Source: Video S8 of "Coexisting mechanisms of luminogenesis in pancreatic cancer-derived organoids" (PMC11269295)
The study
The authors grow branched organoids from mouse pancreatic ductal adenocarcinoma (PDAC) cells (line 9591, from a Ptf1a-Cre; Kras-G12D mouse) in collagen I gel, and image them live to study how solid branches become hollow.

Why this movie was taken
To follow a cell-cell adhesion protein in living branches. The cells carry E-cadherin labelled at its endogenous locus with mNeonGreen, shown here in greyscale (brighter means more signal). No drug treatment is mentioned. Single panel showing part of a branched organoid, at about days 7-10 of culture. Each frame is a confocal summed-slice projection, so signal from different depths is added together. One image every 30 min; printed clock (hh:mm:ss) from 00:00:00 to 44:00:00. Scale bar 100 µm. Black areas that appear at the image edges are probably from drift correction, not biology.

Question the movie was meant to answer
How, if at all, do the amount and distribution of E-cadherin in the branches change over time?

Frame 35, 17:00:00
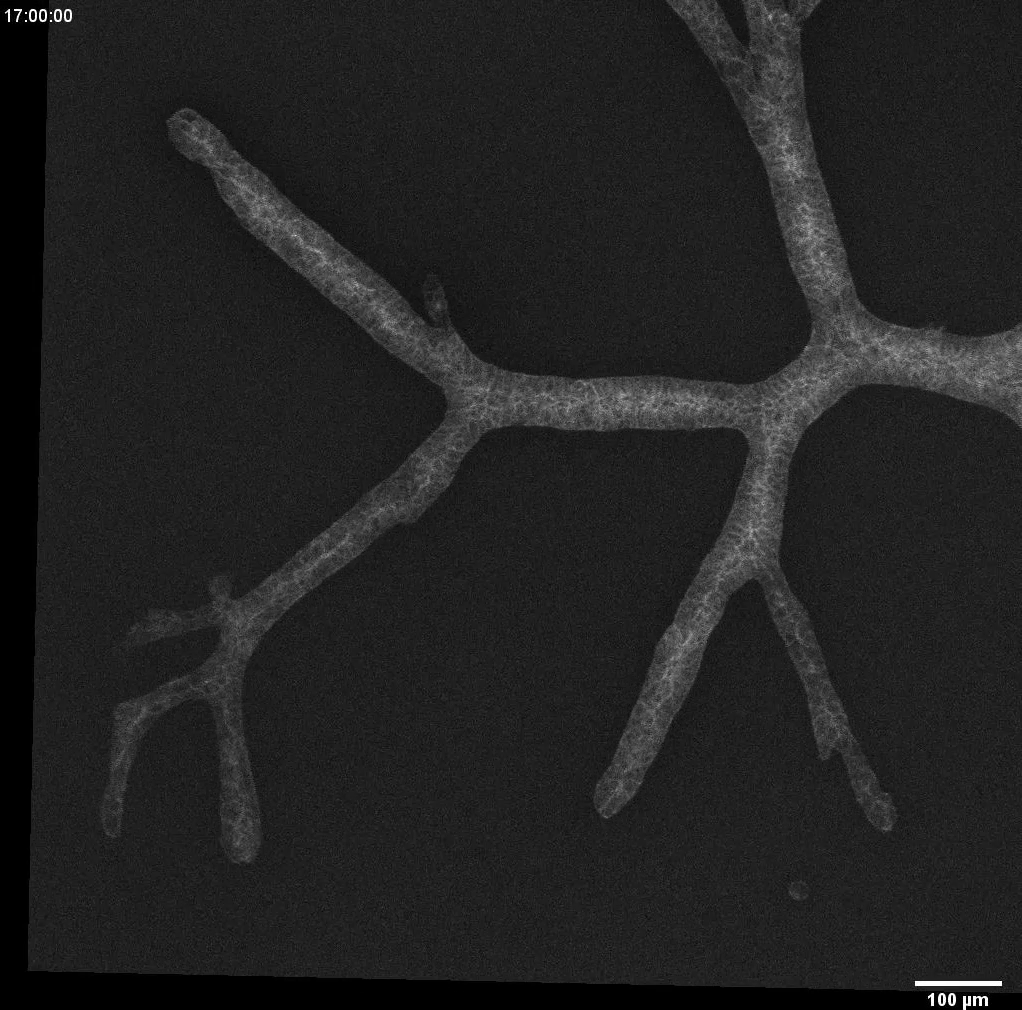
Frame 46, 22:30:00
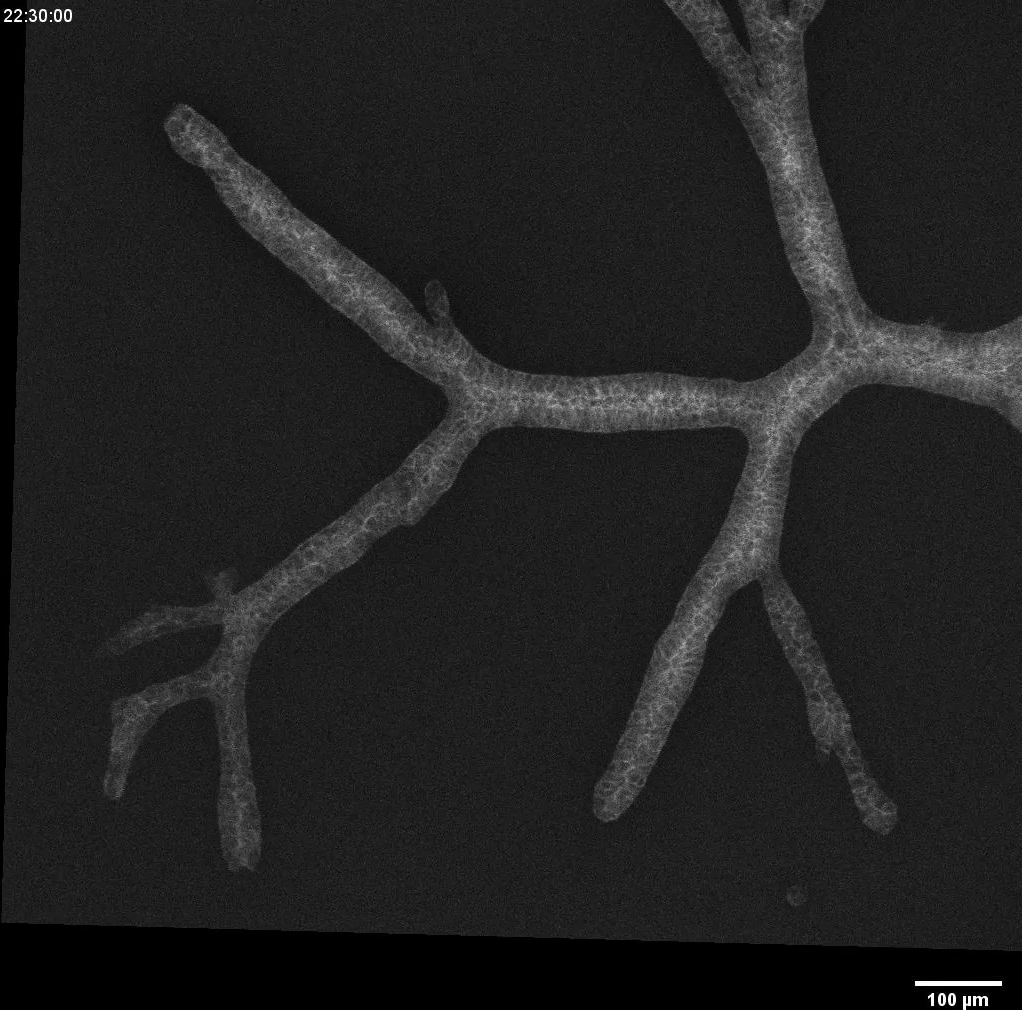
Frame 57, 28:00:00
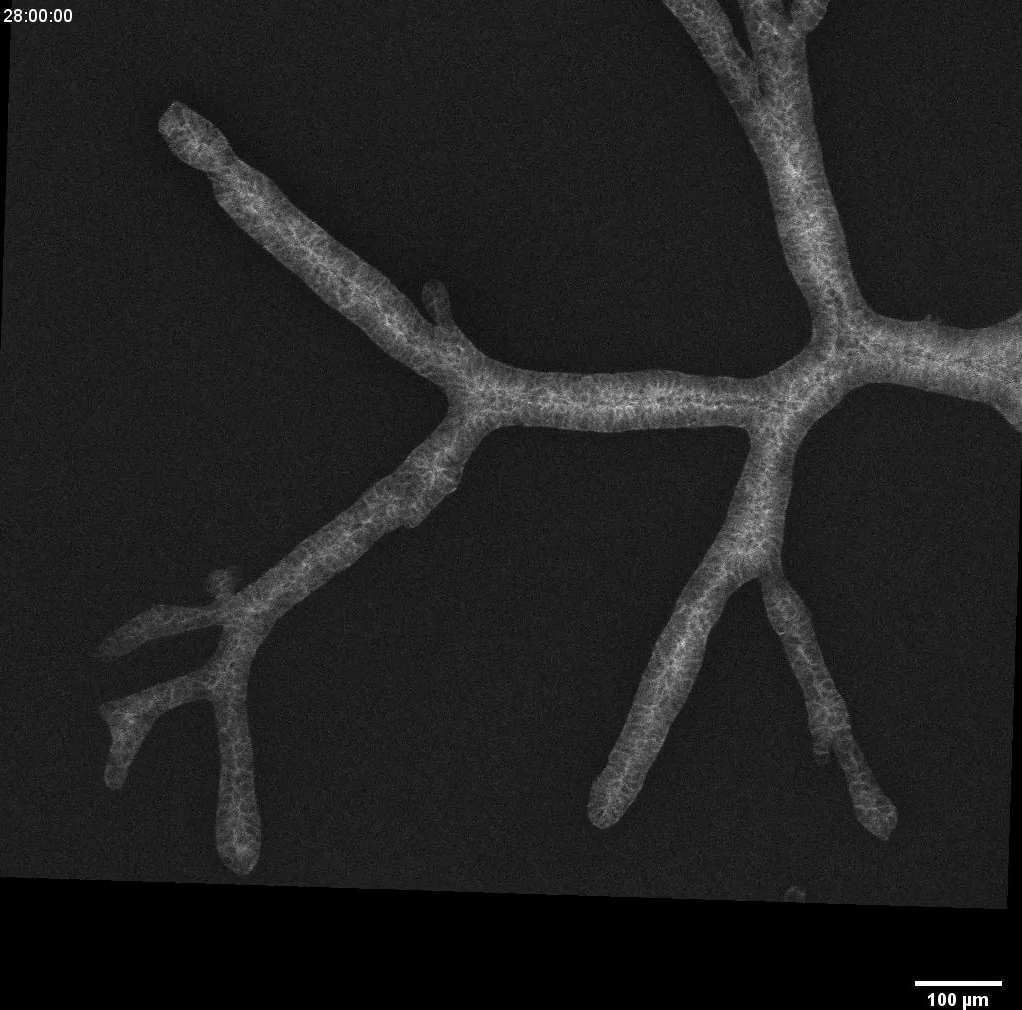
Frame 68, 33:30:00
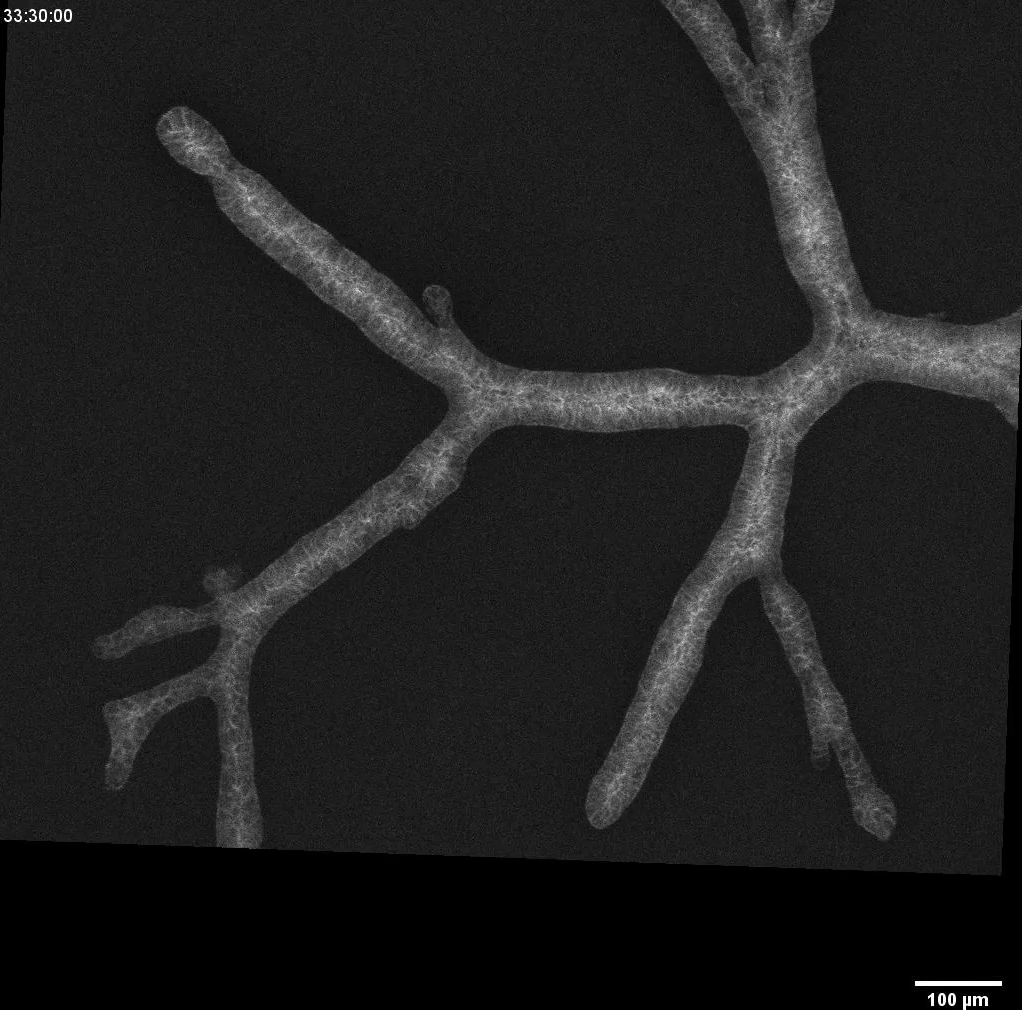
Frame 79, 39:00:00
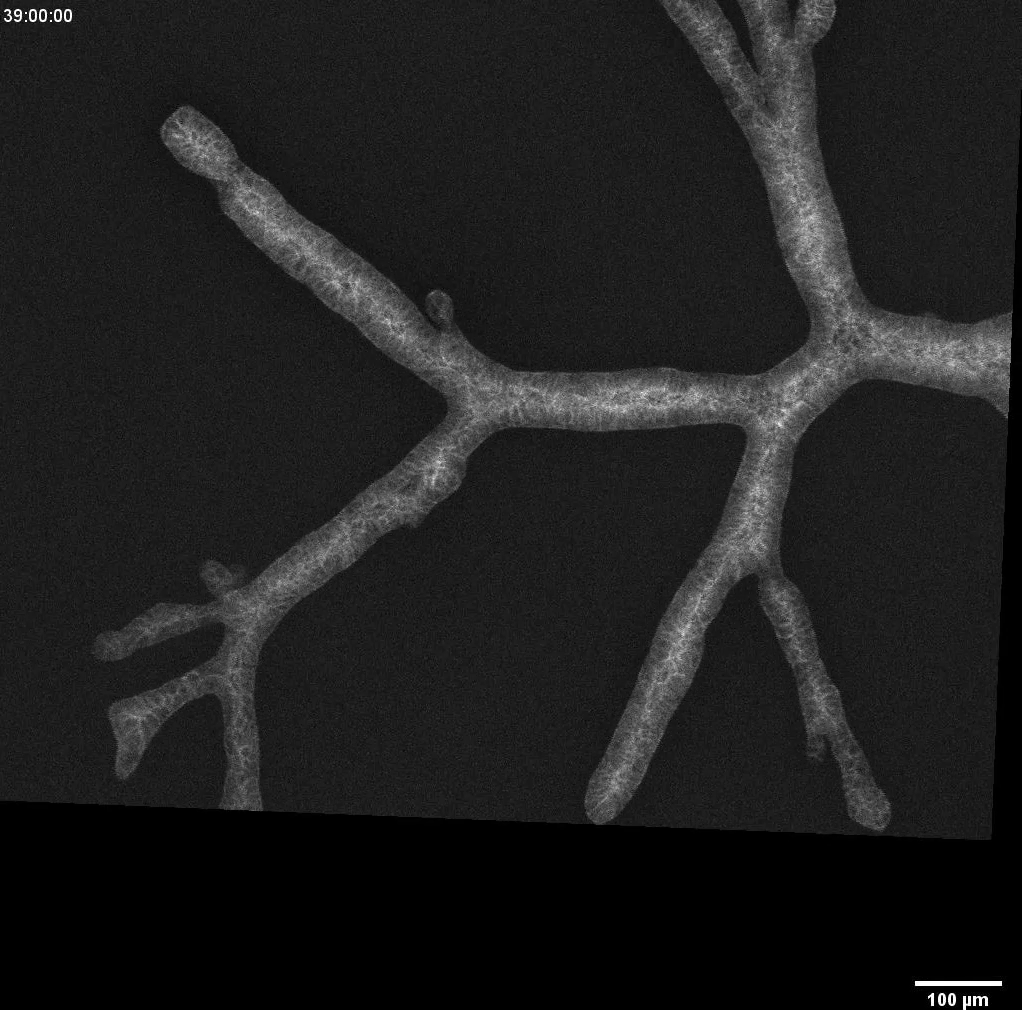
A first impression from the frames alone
A narrow axial E-cadherin seam with fine dark breaks forms, then dissolves: a possible failed or reversible lumen opening. Seen: around 25:00-28:30 the broad bright middle of this trunk sharpens into a thin bright line with dark dashes beside it, and by 33:30 it is a patchy mesh again without leaving a cavity, while the crosswise outlines at the margins remain. Knowledge: lumens are usually described as nucleating, growing and fusing, and fluid-filled microlumens can also collapse when they leak or lose pressure. Inference: radial cell order and an organised axial surface may be separable, with the order stable and the axial surface forming in trials that can fail. If so, hollowing is limited by stabilising the axial surface, not by orienting the cells or by having enough E-cadherin. A shift of the axis out of a common plane could also blur the line in a summed projection.

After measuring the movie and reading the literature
Fluctuating E-cadherin tracks, no proven failed lumen
In one stretch of a tumour organoid branch, a bright E-cadherin line that seemed to form and dissolve is mostly a brief sharpening of one of two longer-lived tracks beside a dimmer core, and the images give no positive evidence of a lumen opening and failing.

The decisive tests cannot be run: this movie has no single slices, nuclei, apical marker or fluid dye. What follows concerns one event in one half of one trunk.

As these cancer-derived branches thicken, outer cells become columnar and E-cadherin rises towards the middle. The first reader saw a bright line with dark breaks form at about 25-28.5 h and blur by 33.5 h, and suggested a lumen that tried to open and failed.

Something is there. Bright lines flank dark dashes. Sharpness peaks at frames 56-61 (up to 0.188, mostly 0.11-0.15 earlier and 0.10-0.12 later), and the dip between lines is deepest at frames 51-58 (0.111, against 0.052 before and 0.068 after).

But it is two tracks beside a dimmer core, not one seam. From 20 h they are present in 11 of 12 time blocks in each half of this trunk, fading in the last block here; three other branches show them in 0, 0 and 4 of 12. Band width hardly changes and core signal keeps rising. The sharpening is near the upper end of ordinary variation, and larger swings occur elsewhere.

The dark breaks do not behave like a new set of cavities. Their number, size and depth are nearly constant, and the darkest parts of the core brighten steadily. Seven of 11 spots at frame 56 can be followed to frame 68, after the supposed dissolution. Against this, only 7 of 15 from frame 58 can, 6 of 15 trace back from frame 57, and tracking in the other half is poor (1 of 9, 2 of 8). So cell interiors are likely but not shown. Implanted gaps of 8 µm or less look like ordinary spots, so a small, brief opening cannot be excluded.

The source paper, citing this movie, describes a central population surrounded by strong E-cadherin. Its slices show a cobbled core before opening and its kymograph from this trunk shows sustained central brightening. It separately shows microlumens that grow and deflate in bright field, so reversible opening is already reported, on better evidence.

Best reading, about 70%: a persistent E-cadherin border around a solid core in this trunk, one side of which briefly looked sharper in a summed projection. The cause of that sharpening is untested. The claim that hollowing is limited by stabilising an axial surface does not follow. Slices with an apical marker and fluid dye at 5-10 min intervals would settle it.

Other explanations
1. Temporary straightening of one core border by cell rearrangement, without fluid (about 18%; not separable from the favoured reading without slices). For: about 3 h peak in the lower track, turnover of about half the spots. Against: similar swings elsewhere.
2. Failed or reversible lumen opening (about 5%). For: transient microlumens that grow and deflate in bright field in this system (Fig. 2H, Video S4); the deepest dip falls in the claimed frames. Against: no new class of dark spots, rising minima, 7 of 11 spots remaining at frame 68. Limit: an implanted 8 µm gap gives relative depth 0.79, like ordinary spots; 5 µm gives 0.89; 12 µm gives 0.67. Small or brief gaps cannot be excluded.
3. Focus drift or tilt of the axis (about 6%). Lateral texture falls smoothly (0.14 to 0.13 over frames 52-64), with no step; tilt of the core alone is not testable.
4. Bleaching, saturation or splicing (about 1%). Core signal rises; no saturated pixels in the lower part of the trunk checked and no jump in frame differences near the event.

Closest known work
PMC11269295 (opened; source, nearest). Same: central cells bordered by strong E-cadherin before lumen opening, in this very movie; transient deflating microlumens elsewhere. Differs: no short sharpening of one track described. What is left as new: only that about 3 h fluctuation, in one place.
PMC9445099 (opened at passages; earlier paper on these organoids). Same: fault lines precede microlumens, which swell and fuse. Differs: no live E-cadherin seam or reversal in the passages read.
PMC9753465 (opened at passages; mouse stem-cell clusters). Same: E-cadherin adhesion places the apical initiation site. Differs: no reversible seam in the passages read.
PMC8445475 and PMC10656516 (search abstracts only, not opened): theory and vesicle models of microlumen coarsening and hydraulic opening of adhesions.

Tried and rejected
First crops mostly missed the trunk; the "trunk" intensity column in a check is gel background and was not used. Sharpness looked like an event (0.188 at frame 57) but excesses up to 0.055 occur elsewhere. Dip looked specific (0.111) until the left half showed about 0.10 at 22-26 h. Dark-spot depth failed as a decisive cavity test (8 µm implants match ordinary spots). I tested whether the double track is general: it is not, being absent or rare in three other branches. Spot tracking supports persistence only partly (7 of 11 and 7 of 15 here; 1 of 9 and 2 of 8 in the other half), so I lowered the main explanation to 70%.

